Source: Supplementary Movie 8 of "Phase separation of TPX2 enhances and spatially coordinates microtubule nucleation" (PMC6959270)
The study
The authors add purified versions of the microtubule-associated protein TPX2 to meiotic Xenopus laevis egg cytosol (a cell-free extract) and image microtubule formation, to learn how different parts of TPX2 contribute to branching microtubule nucleation (new microtubules starting from existing ones).

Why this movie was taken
It tests two chimeras in which TPX2 residues 1-480 are replaced, keeping the C-terminal part (480-716). Top row: disordered region of the microtubule-binding protein BuGZ (caption IDR_TB-CT-TPX2; printed label IDR_Pos-CT-TPX2). Bottom row: synthetic positively charged, disordered peptide (caption Syn_Pos-CT-TPX2; printed label reads Sm_Pos-CT-TPX2). Columns, left to right: 25, 50 and 100 nM. Red: Cy5-tubulin (microtubules). Green: EB1-mCherry (growing plus ends). TIRF microscopy; vanadate inhibits motors. Endogenous TPX2 was probably depleted and RanQ69L added, as in the paper's concentration series. Methods give 2 or 4 s per frame and about 30 min for such movies; no clock or scale bar is visible. Brightness may differ between panels.

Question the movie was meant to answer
Do microtubules form with each chimera at each concentration, and if so, when, how many and in what arrangement?

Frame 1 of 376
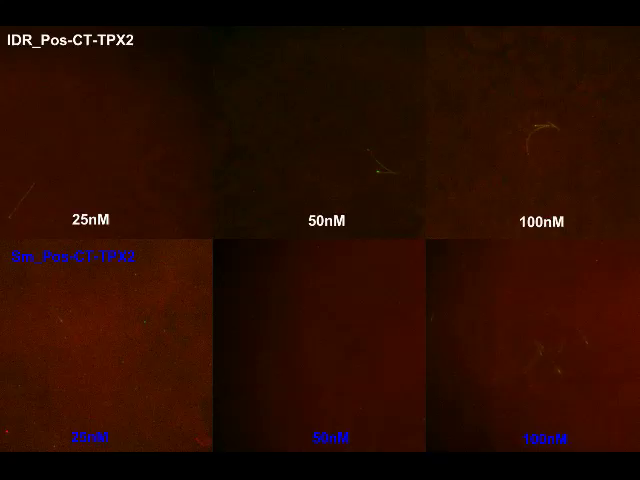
The egg cytosol holds soluble tubulin well supplied with GTP, yet new microtubules rarely start on their own, because assembling the first few subunits is slow. In branching nucleation, TPX2 binds an existing microtubule and, with augmin and the γ-tubulin ring complex, starts a daughter at a shallow angle and with the same polarity, so growth can become autocatalytic. RanQ69L, if added here as in the related series, would keep TPX2 free of importins. The C-terminal half of TPX2 is the minimal branching part, while the N-terminal half raises its efficiency, probably by helping it condense with tubulin (PMC10284871). The chimeras ask whether an unrelated disordered or positively charged segment can do that job.

At the start, the system is almost entirely unpolymerised: Cy5-tubulin gives mostly diffuse signal. With the BuGZ chimera, one thin microtubule lies in the 25 nM field, two filaments converge at 50 nM, one with an EB1 spot that suggests a growing plus end, and a curved filament with a split end lies at 100 nM. These could be early branches or merely crossing microtubules. With the synthetic chimera, 25 nM shows one short EB1-marked streak among specks, probably a young microtubule, 50 nM no clear microtubule, and 100 nM a few short, faint filaments. Recording may have begun after mixing, so this is not necessarily time zero.

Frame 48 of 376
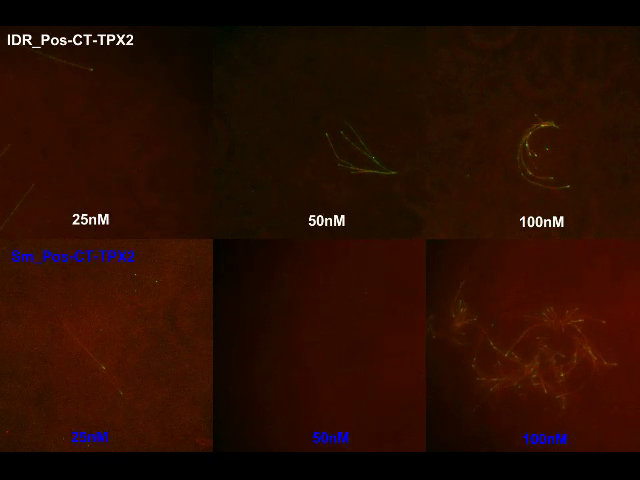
The synthetic chimera at 100 nM has entered autocatalytic growth: each new microtubule adds lattice on which more can start. A few filaments first mostly lengthened, then EB1-marked plus ends multiplied to dozens, mainly in the second half of the interval. They cluster along existing microtubules and splay into fans, while a separate cluster arises near one edge. Spontaneous nucleation alone should scatter them more evenly.

The BuGZ chimera branches more slowly. At 50 nM, several filaments share one base, with EB1 at the far tips, so the converging pair noted earlier was probably an early branch. At 100 nM, extra plus ends run along the curved filament, as expected if daughters keep the mother's polarity. At 25 nM, only separate, unbranched microtubules appear.

The synthetic chimera at 25 nM has one thin track with two EB1 spots, perhaps a daughter growing along its mother. Its 50 nM field remains empty, so the response does not simply follow dose; sparse, chance initiation or poor imaging could explain this.

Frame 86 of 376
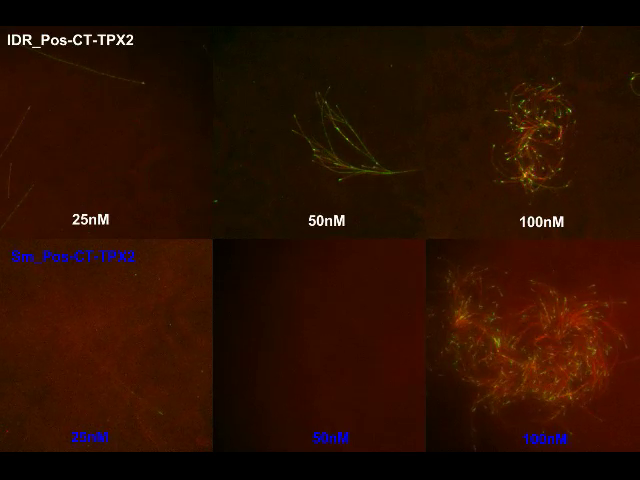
At 100 nM, the BuGZ chimera has now entered autocatalytic growth too. EB1-marked plus ends along the curved filament rose slowly at first, then multiplied to dozens as daughters fanned to both sides of the arc and served as lattice for more. It trails the synthetic chimera, but that field began with more filaments, so the delay does not prove weaker activity. The synthetic chimera's clusters have merged into a dense network with more than a hundred plus ends, many at its outward-facing rim. Surrounding cytosol stays nearly empty, again pointing to nucleation from existing microtubules.

At 50 nM, BuGZ-driven branches lengthen and increase modestly in a narrow, aligned fan. One filament also extends beyond the shared base with EB1 at its far tip, so it is probably an oppositely oriented microtubule.

At 25 nM, BuGZ microtubules elongate and another appears, but none branches. The synthetic chimera's single track opens into a fork: the two plus ends that had followed one another along the same lattice diverge at a shallow angle, both still moving away from the old base, and the leading one leaves the field. This is what a same-polarity daughter would look like, although two bundled microtubules splitting apart could too. Its 50 nM field remains empty.

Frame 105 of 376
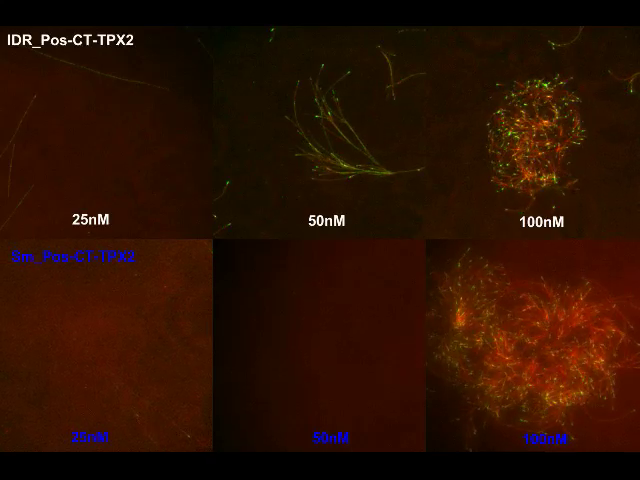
Branching is now adding microtubules faster than the 100 nM networks spread. With the BuGZ chimera, daughters fill the space enclosed by the curved mother, turning the open arc into a compact, rounded mass in which EB1-marked plus ends roughly double while the area they occupy grows by about half. The rim advances about as far as the leading tips at 50 nM, so the compactness reflects more frequent branching from a short, curved mother rather than stalled plus ends. The synthetic chimera's network also gains polymer mainly by filling gaps; its Cy5-tubulin signal rises while its outer boundary moves only modestly.

At 50 nM, the BuGZ fan mostly lengthens, its EB1-marked tips moving away from the shared base. A separate filament appears nearby and then acquires a few diverging arms, probably a new branching site, although drifting or settling microtubules could look similar.

At 25 nM, the BuGZ microtubules elongate without branching. With the synthetic chimera, the second arm of the fork keeps growing and its EB1 spot nearly reaches the edge of the field, while the shared older lattice fades from view. Its 50 nM field is still empty.

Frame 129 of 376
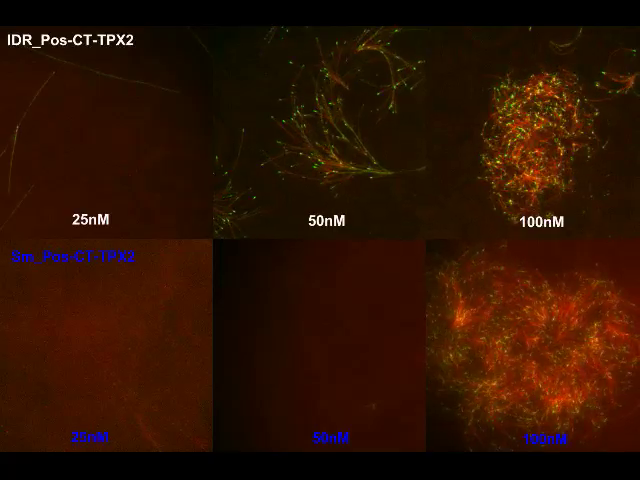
At 50 nM, the BuGZ chimera has now moved from mainly lengthening its branches to multiplying them. The main fan first extends, then, mostly in the second half of the interval, gains many EB1-marked plus ends, still largely facing away from the shared base. The nearby filament becomes a many-armed arc and another fan develops at the field edge, supporting the earlier branching reading over settling. Each founder microtubule apparently seeds its own network. These fans remain more open than the 100 nM mass, probably because branching is less frequent relative to elongation.

At 100 nM, the BuGZ network grows denser and spreads modestly, while a small neighbouring fan develops. The synthetic chimera's network fills remaining gaps and its rim advances slightly.

At 25 nM, BuGZ microtubules elongate and two now appear to meet or overlap, without clear branching. With the synthetic chimera, one arm of the fork has grown out of the field; a fresh EB1 spot runs down the other in the original direction, so new plus ends still form on or beside old lattice. At 50 nM, a faint spot is too indistinct to call a microtubule.

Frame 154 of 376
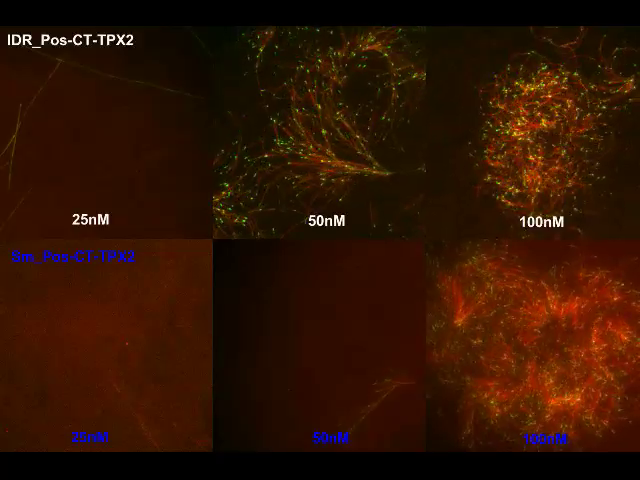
With the synthetic chimera at 50 nM, a microtubule network is finally visible: the faint spot noted earlier gives way, within about five frames, to a slanting filament, which then gains a few short arms at one end. The filament becomes visible far faster than plus ends grow elsewhere, so it was probably already polymerised and settled into the illuminated layer or rose above what the video preserves. The arms that follow do fit branching, but the founder's own start is not captured, and the delay may be shorter than it looks.

At 50 nM, BuGZ-driven fans are now in rapid amplification. EB1-marked plus ends roughly double, and daughters from the main fan, arc and edge fan begin to interleave, while the main fan keeps its shared base and polarity.

At 100 nM, both large networks expand little. The BuGZ mass changes modestly as its neighbouring fan grows. The synthetic network becomes patchier, with tubulin-rich bundles around a dimmer centre; local turnover, incomplete motor inhibition or polymer leaving the illuminated layer could explain this.

At 25 nM, BuGZ microtubules lengthen and cross without clear branching. With the synthetic chimera, only the remaining arm of the fork is still visible.

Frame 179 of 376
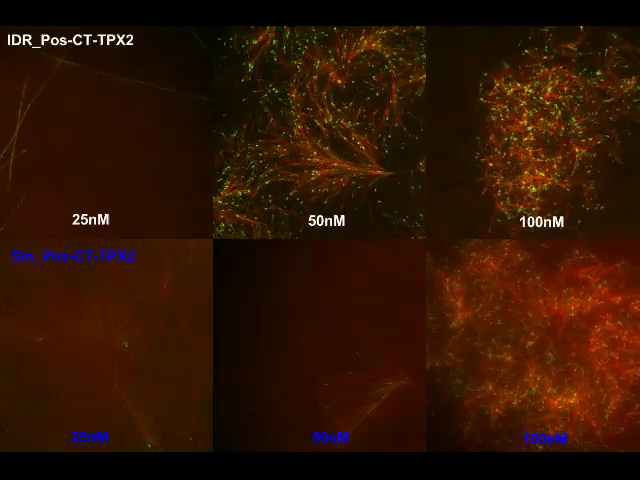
The synthetic chimera at 50 nM is now clearly branching: its few short arms become a sparse fan, and EB1-marked plus ends move steadily away from a shared base. Some tips appear detached, probably because their lattice is too faint to see. Late initiation thus leads to the same polar arrangement seen with BuGZ, though with far fewer microtubules so far.

At 100 nM, the synthetic network gradually loses its tubulin-rich bundles, especially on one side, yet EB1 spots persist throughout. Growth therefore continues, and simple arrest is unlikely; turnover or polymer moving out of the illuminated layer remains possible.

With BuGZ at 50 nM, plus ends keep multiplying and neighbouring fans merge into a nearly continuous network, while the main base stays put. The 100 nM mass changes little, apart from looser growth toward its neighbouring fan.

At 25 nM, BuGZ microtubules lengthen and another short filament crosses the group, without clear branching. With the synthetic chimera, new EB1 spots run along and beside the faint track in its original direction. Their shared polarity suggests occasional branching from one lattice, but no fan forms, and one more plus end enters from elsewhere.

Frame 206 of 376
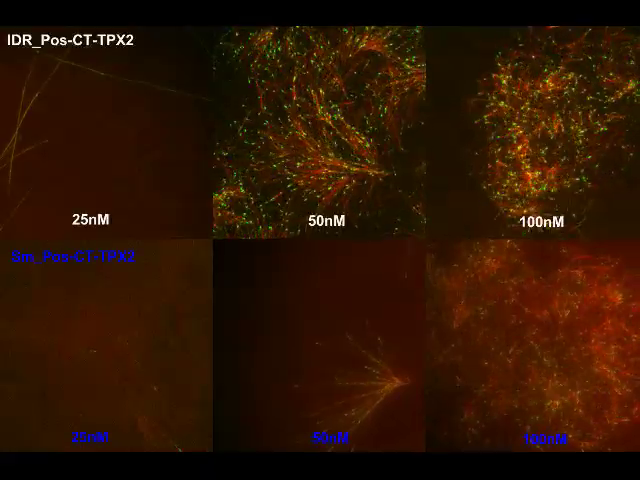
With the synthetic chimera at 50 nM, branching is turning the late founder into a true fan. New arms appear steadily and the spread widens, while most EB1-marked plus ends move away from the fixed base, so daughters still inherit the mother's polarity. The rest of the field stays almost empty, suggesting that founding microtubules, more than elongation, are scarce here.

At 100 nM, the synthetic network keeps losing distinct tubulin-rich bundles and becomes more diffuse, yet EB1 spots remain scattered throughout, though fewer. Plus ends therefore still grow; fewer or shorter-lived microtubules, or polymer leaving the illuminated layer, fit better than bleaching of Cy5-tubulin alone, which would not remove EB1 spots.

BuGZ networks at 50 and 100 nM are already dense and change mainly by local rearrangement: at 50 nM, branches fill in beside the main fan, and at 100 nM the mass loosens toward its neighbour.

At 25 nM, the short BuGZ filament elongates across the group without branching. With the synthetic chimera, several plus ends keep moving: some continue in the direction of the old track and one crosses from another side. The lattice behind them fades from view, so EB1 shows growth that Cy5-tubulin hardly does.

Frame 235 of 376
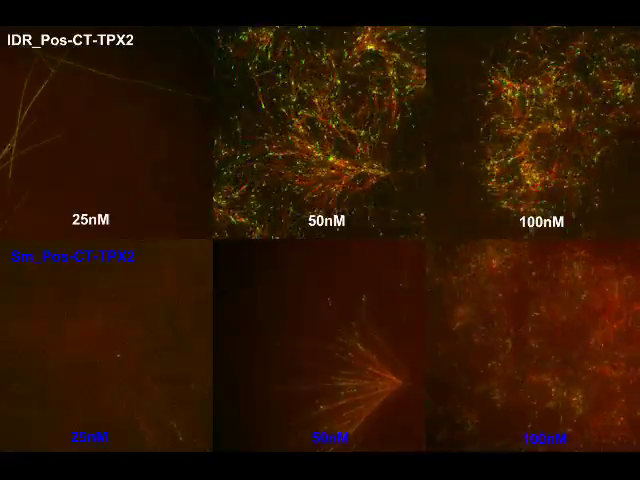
Branching by the synthetic chimera at 50 nM is still in its productive phase: new arms fill the gaps of the fan steadily, and tubulin-rich lattice builds up near the base while EB1-marked plus ends lead outward. The base shifts only slightly, so daughters keep radiating from one founder, and a few tips ahead of the fan probably sit on lattice too faint to see.

The older networks have stopped amplifying. With BuGZ at 50 nM, EB1-marked plus ends hold at a plateau and the free space between them stays small, so nucleation now roughly balances loss. At 100 nM, the mass stops spreading and its Cy5-tubulin signal slips a little while plus ends hold in number. The synthetic 100 nM network, the earliest to amplify, loses both polymer and plus ends, consistent with ageing.

At 25 nM, the BuGZ chimera now seems to branch, sparsely: an EB1 spot appears beside a long microtubule near where two cross, and becomes the tip of a short filament running at a shallow angle in the same general direction. One isolated filament could still be chance. With the synthetic chimera, two plus ends keep moving across the field, without a fan.

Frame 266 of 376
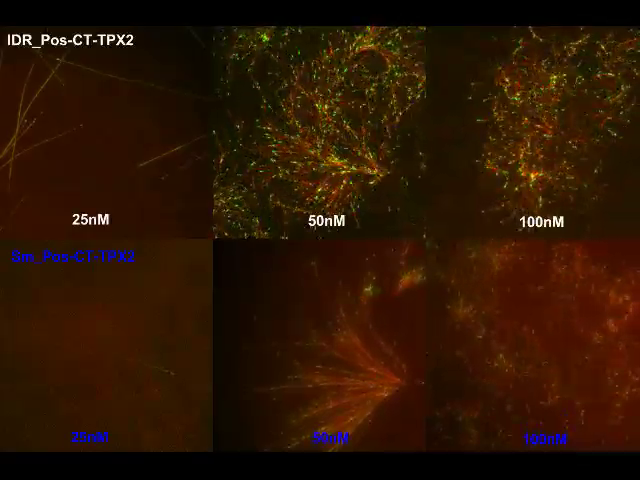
With the synthetic chimera at 50 nM, branching continues strongly. The main fan lengthens, widens and gains tubulin-rich lattice around a nearly fixed base. At the field edge, a separate EB1-marked cluster appears early and becomes a compact, tubulin-rich tuft, either a new founder or a network growing in from outside. A second bright cluster lies at the leading end of a long curved arm that joins the main fan, so it is better read as branching along that arm than as another founder.

At 100 nM, the synthetic network thins further, leaving its centre sparse but EB1 spots scattered around it. The BuGZ mass loses Cy5-tubulin signal while its plus ends hold in number, so its microtubules may be getting shorter. At 50 nM, BuGZ plus ends stay at their plateau.

At 25 nM, BuGZ branching becomes more convincing: two or three short microtubules now leave the same stretch of lattice at shallow angles, their EB1-marked tips all moving away from it the same way. A long filament elsewhere appears within a few frames, too abruptly for growth, so it probably settled into the illuminated layer or was hidden by video compression. With the synthetic chimera, one plus end crosses the field steadily, trailing a faint track.

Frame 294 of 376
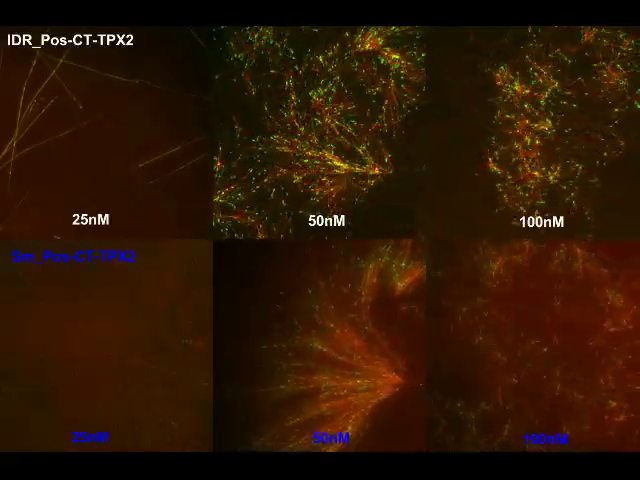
With the synthetic chimera at 50 nM, branching still outpaces loss. Arms and EB1-marked plus ends fill the main fan while its base stays put. The cluster at the leading end of the curved arm becomes a strand continuous with that arm, its plus ends moving outward. The edge tuft spreads into its own small fan, and the two begin to interleave late in the interval.

The BuGZ networks now differ. At 50 nM, the number of plus ends and the space between them barely change, a steady state in which new microtubules replace lost ones. At 100 nM, plus ends become fewer and the mass thins, so loss now exceeds new growth or polymer leaves the illuminated layer. The synthetic 100 nM field becomes slightly sparser.

At 25 nM, the BuGZ daughters lengthen from their shared stretch of lattice into a sparse, narrow fan, all tips advancing the same way, which supports slow branching. A second filament also emerges parallel to the recent arrival elsewhere but shares no visible base with it. With the synthetic chimera, the steadily moving plus end leaves the field, and another enters from the opposite side and heads inward, so the microtubule is not simply lost.

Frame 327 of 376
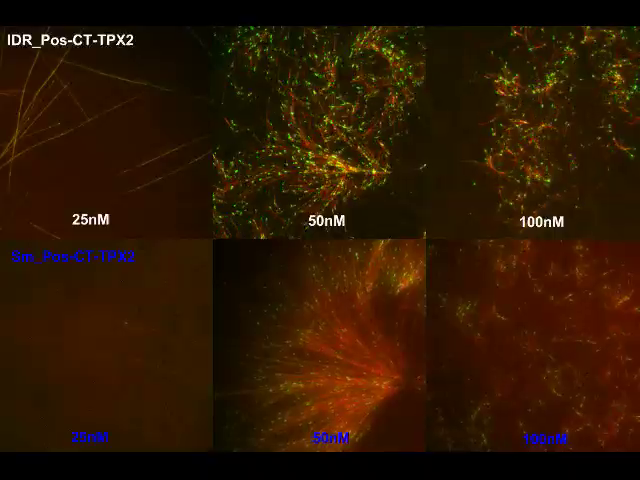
With the synthetic chimera at 50 nM, branching still outpaces loss. New arms steadily fill the fan while EB1-marked plus ends push its rim outward from a nearly fixed base, and the main and edge fans now interleave over a broad front. Cytosol behind the base stays largely empty, as expected if daughters keep the founder's polarity. The Cy5-tubulin haze thickens as single microtubules become harder to resolve, probably because polymer is also building up above the illuminated layer.

The 100 nM networks keep thinning. The BuGZ mass breaks into separate clumps, and the synthetic field is reduced to short, scattered microtubules. Even there a small EB1-rich cluster gathers late, so local nucleation may persist, though drift could also bring it in. At 50 nM, BuGZ's main fan keeps its base while plus ends hold their number, so turnover stays balanced.

At 25 nM, the BuGZ daughters lengthen between the two crossing microtubules and further tips appear among them, so slow branching continues; another short filament nearby has no clear base. The parallel pair extends in the same direction, so a common origin outside the field is possible but unproven. With the synthetic chimera, one plus end keeps crossing the field; no network forms.

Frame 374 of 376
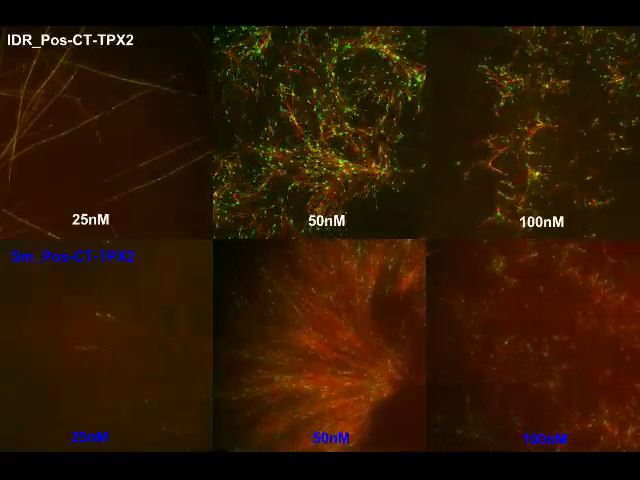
The synthetic chimera's fan at 50 nM is still spreading, but its gain of polymer slows: the rim pushes outward from a nearly fixed base while the Cy5-tubulin signal, which had climbed steadily, levels off late in the interval. New growth and loss may be approaching balance, although part of the network now lies beyond the field or above the illuminated layer.

BuGZ networks differ. At 50 nM, plus ends keep their plateau and the main fan still converges on its base, though its microtubules are less parallel than during the early spread. At 100 nM, plus ends become fewer and the clumps shrink into small, separate groups of short, curved microtubules tipped with EB1. The synthetic 100 nM field keeps only short, scattered microtubules.

At 25 nM, the sparse group of BuGZ daughters persists beside long, separate and crossing microtubules. With the synthetic chimera, the plus end already crossing the field moves on, others follow along its path, and a short separate track appears nearby.

In these fields, both chimeras support dense branched networks at 50 and 100 nM; at 25 nM, BuGZ gives a sparse late fan and the synthetic chimera at most an early fork. Onset is earlier at 100 nM, although chance founding clearly affects timing.

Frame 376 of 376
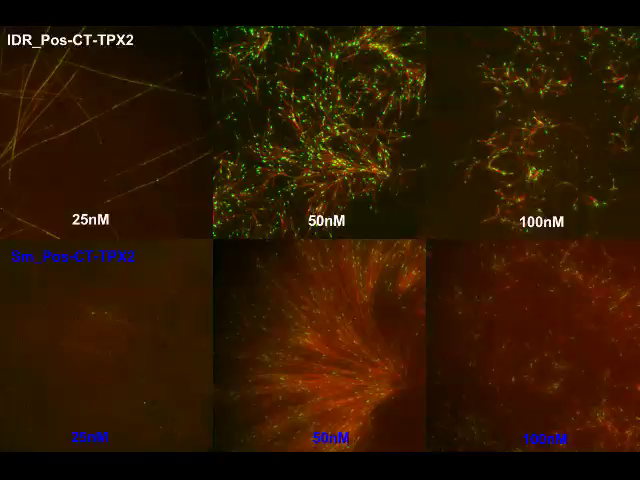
The system does not visibly change state in these last frames. All fields sharpen at once, most likely a video-encoding effect, so newly distinct microtubules are not new nucleation.

The clearer view does show plus ends still present in the ageing BuGZ networks. At 50 nM, discrete EB1 spots sit at the ends of many short microtubules, and the main fan still converges on its base. At 100 nM, small groups of thin, curved microtubules carry EB1 at their tips, so even this depleted network has not simply arrested. The synthetic 50 nM fan keeps distinct EB1 spots across its radiating arms, so growth continues although the total polymer has levelled off.

At 25 nM, the long BuGZ microtubules remain, with the few finer daughters still converging on one stretch of lattice, while one of the synthetic chimera's late tracks is barely detectable. The overall contrast is one of degree: dense branched networks at 50 and 100 nM, and only rare branching at 25 nM.

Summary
Egg cytosol starts few microtubules spontaneously. In branching, TPX2's C-terminal part, with augmin and γ-tubulin ring complexes, starts daughters on existing microtubules, so growth can feed itself. The chimeras test substitutes for residues 1-480.

At 100 nM, the synthetic chimera amplified by frame 48 and BuGZ by frame 86 (roughly 1.5-3 and 3-6 min into the recording at 2-4 s per frame, if no frames were dropped). At 50 nM, BuGZ branches shared a base by frame 48 and multiplied during frames 105-206. The synthetic founder came into view only at about frame 131, too abruptly to be its actual start, then built a fan still dense at the end. EB1-marked plus ends mostly led away from the bases, so daughters kept their mothers' polarity.

Later fates differ. The synthetic 100 nM network fell from about 330 detected plus ends near frame 126 to under 70, and the BuGZ one from about 320 near frame 176 to about 170. BuGZ at 50 nM held near 400 from frame 201 onward, a balance of nucleation and loss. At 25 nM, BuGZ gave long microtubules and, from about frame 210, a few shallow-angle daughters; the synthetic chimera gave a few moving plus ends and an early fork.

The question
Both chimeras form dense branched networks at 50 and 100 nM. At 25 nM, branching is rare: BuGZ ends with roughly a dozen long microtubules, among them a sparse late group of daughters (frames 226-376), and the synthetic chimera shows one shallow fork (frames 60-105) and a few faint tracks. BuGZ shows fans at 50 nM and a compact mass at 100 nM (frames 105 and 206); the synthetic chimera shows a dense network at 100 nM (frame 105) and a late fan at 50 nM (frames 206-376).

The companion movies give context. The C-terminal part alone shows no dense network at 250 nM, a late fan at 500 nM and an early network at 1000 nM, whereas full-length TPX2 networks appear at 50 nM, slowly, and at 100 nM. Both chimeras therefore work at doses like full-length TPX2 and about ten times below the C-terminal part alone, so each substitute helps. Single fields, separate movies, uncertain time zero and different brightness prevent ranking the two, and dense networks can only be counted roughly.

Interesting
First, BuGZ microtubules are long at 25 nM, form extended fans at 50 nM and stay short, often curved, at 100 nM. The C-terminal part alone also gives short, curved microtubules at 1000 nM, but full-length TPX2 at 500 nM still makes long, aligned fans. Dense branching alone may therefore not explain the shortening; residues 1-480 may help keep microtubules long or straight. The pattern is clear but its cause is uncertain. Tracking EB1 speeds and lifetimes at matched plus-end density, with added tubulin, would test this.

Second, 100 nM networks lose polymer and plus ends, and the earliest to amplify loses most, while BuGZ at 50 nM stays steady. Nucleation may fall below turnover as a factor or energy runs down. Full-length TPX2 networks at 100 nM also lose Cy5-tubulin signal while keeping most EB1 spots, so dimming itself is not peculiar to the chimeras. Loss of EB1 spots argues against bleaching alone, but exit from the illuminated layer remains possible. Varying laser exposure, imaging in depth and replenishing energy mix or chimera would help.

Third, the synthetic 50 nM field looks empty for a third of the movie, then branches strongly from one founder, while plus ends at 25 nM are present from the start. Founding and branching may be limited separately. I have low confidence from one field whose founder's start was not captured. Many fields, with and without added stabilised microtubule seeds, would show whether seeds abolish the delay.

